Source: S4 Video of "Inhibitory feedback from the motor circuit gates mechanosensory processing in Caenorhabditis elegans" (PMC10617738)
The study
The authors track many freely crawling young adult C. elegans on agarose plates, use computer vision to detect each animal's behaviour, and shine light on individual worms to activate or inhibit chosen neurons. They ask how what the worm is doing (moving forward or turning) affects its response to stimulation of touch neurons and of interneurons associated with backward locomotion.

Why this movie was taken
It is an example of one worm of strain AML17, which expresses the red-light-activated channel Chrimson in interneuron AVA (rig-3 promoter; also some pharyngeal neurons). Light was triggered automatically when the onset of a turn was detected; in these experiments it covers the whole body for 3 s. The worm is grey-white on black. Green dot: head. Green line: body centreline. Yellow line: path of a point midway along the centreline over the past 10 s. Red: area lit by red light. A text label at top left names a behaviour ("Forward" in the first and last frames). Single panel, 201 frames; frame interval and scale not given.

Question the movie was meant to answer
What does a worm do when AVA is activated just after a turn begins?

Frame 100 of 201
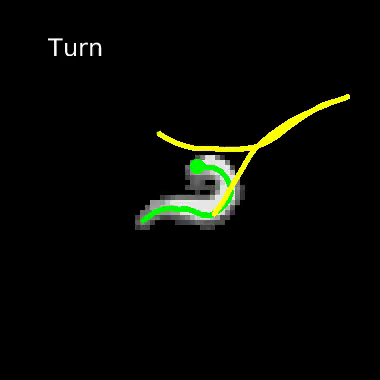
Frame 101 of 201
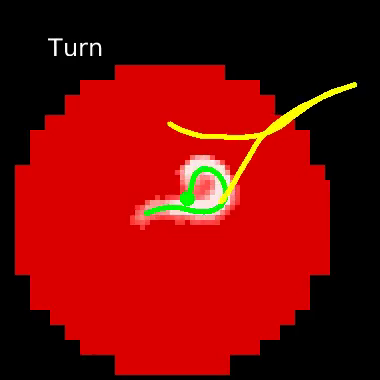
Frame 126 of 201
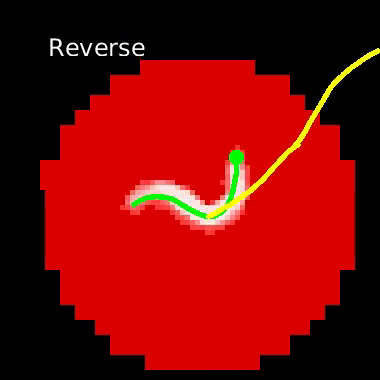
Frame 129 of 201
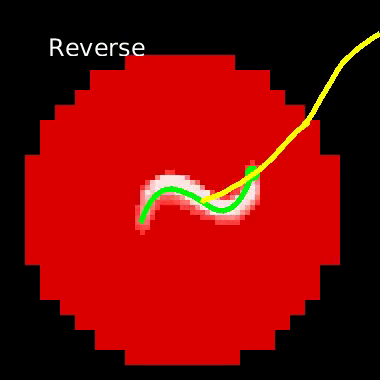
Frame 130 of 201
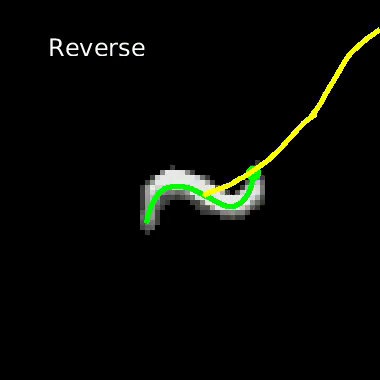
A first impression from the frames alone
The closed turn is unwound backward instead of completed. Seen: the head curls until it meets or nearly meets the rear body (100-103), and midbody travel is stalled. By 109 the head has withdrawn the way it came, the tail has formed a new bend and the midbody is retreating. The deep bend then leaves through the head (109-121). Known: an omega turn normally opens as the head slides past the rear body and the worm leaves forward. Opening of the loop alone is therefore not diagnostic, but opening by tail-led retreat is. Inference: Chrimson-driven AVA overrode an advanced turn, so any turn-related block of backward behaviour probably acts upstream of AVA output. This is one animal with no unlit control. It had just been reversing, and pharyngeal neurons were also lit.

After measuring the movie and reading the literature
Worm backs out of a half-finished turn
In the one available video of this kind, a worm whose backing-up neuron AVA was lit just after it began a sharp turn uncurled and backed away instead of finishing the turn, which is exactly what the source paper says the video shows.

What cannot be tested comes first. There is one AVA-lit turn movie, with one worm and one event, and no unlit or retinal-free partner. Cause therefore rests on the paper's population data.

The first reader's description holds in that 1 of 1 movie. The worm had been reversing and then bent its head sharply. Red light covered frames 101-129. In the blue channel, which removes the red overlay, the head reaches the rear body in 101-104 and encloses a small space, with little change of pose. At 105 the loop opens at the head; over 106-108 the tail makes a new bend while the head lies further back on the side it came from. The deep bend then leaves through the head, as in backward crawling. On the lab-fixed yellow path, the midbody stood still from 96 to 104 and then moved tailward about 50 display pixels by 128. The delay from light to reopening is four frames. This is 0.4-0.8 s, because the stated light duration and the stated trail length imply different frame times. Contact cannot be told from near-contact, and exact retracing was not shown.

Of three other turn-triggered movies, two leave forward: S3, touch neurons alone, and S5, turning neurons inhibited. One, S6, with both manipulations, unwinds backward. Strains and loop tightness differ, so this is contrast, not control.

The best explanation is that AVA activation overrode a turn in progress. Chance re-reversal is unlikely: dim-light turn-triggered AML17 worms reversed in about 4% of 220 events (by eye), against about 84% of 191 under full light (by eye). Off-target pharyngeal expression is not excluded, and the retinal-free AML17 test used blue light on forward-moving worms. That the gate sits upstream of AVA output is an inference from Fig 2B, and very strong AVA drive is not excluded by this movie.

None of this is new. The video's own caption calls it a worm 'aborting a turn and reversing when neuron AVA was activated', and the text draws the same circuit conclusion. The follow-up PMC11460506 repeats it and adds a receptor in RIM. What remains is a finer description: how closed the loop was, and that it opened backward. Sorting the posted turn-triggered AVA tracks by loop closure at light onset would show whether late turns are undone as often as early ones.

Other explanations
1) Spontaneous second reversal: about 4% of 220 dim-light turn-triggered AML17 events (read by eye); about 0.05 here. Caveat: that rate is not split by loop closure or by a preceding reversal.
2) Normal omega opening mistaken for unwinding: against it, head path and tailward midbody travel and the different look of S3; about 0.01.
3) Tracking or head-tail error: the head-dot jump at 101 is partly a fitting effect, but body pixels alone show the reopening and the tail bend; about 0.01.
4) Pharyngeal neurons (I1, I4, M4, NSM) or light itself: not excluded for this strain. Retinal-free AML17 worms were tested with blue light while moving forward, about 0.06 reversal by eye; the retinal-free red test is AML67. About 0.03.
5) Strong AVA drive overrunning a gate that also reaches AVA: compatible with this movie and concerns site, not cause. Against it, AVE drives reversals at least as strongly in forward worms yet falls in turns.

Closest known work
PMC10617738 (opened; source): same video, same observation, same inference. Left over: only the finer description that the loop was closed or nearly so and opened backward with the bend leaving through the head.
PMC11460506 (passages opened): restates that AVA evokes reversals regardless of turning; adds LGC-47 in RIM.
PMC8827482 (passages opened): same closed-loop trigger with touch neurons, fewer reversals in turns; no AVA in the passages read.
PMC7338056 (abstract only): excitation and mutual inhibition between motor states in escape; AVA activation in a turn is not in the abstract.

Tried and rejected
Opening-based head detection jumped onto the line. Hole counting failed because overlays fill the loop. Geodesic tail finding broke at trail crossings, and mask overlap did not show exact retracing. Automatic trail-age matching failed, so frame time stays uncertain and my earlier single value of 0.4 s is withdrawn. Frozen or repeated frames excluded. Cannot be run here: unlit or retinal-free AML17 turns, sorting events by closure (the posted tracks are off-line to me).

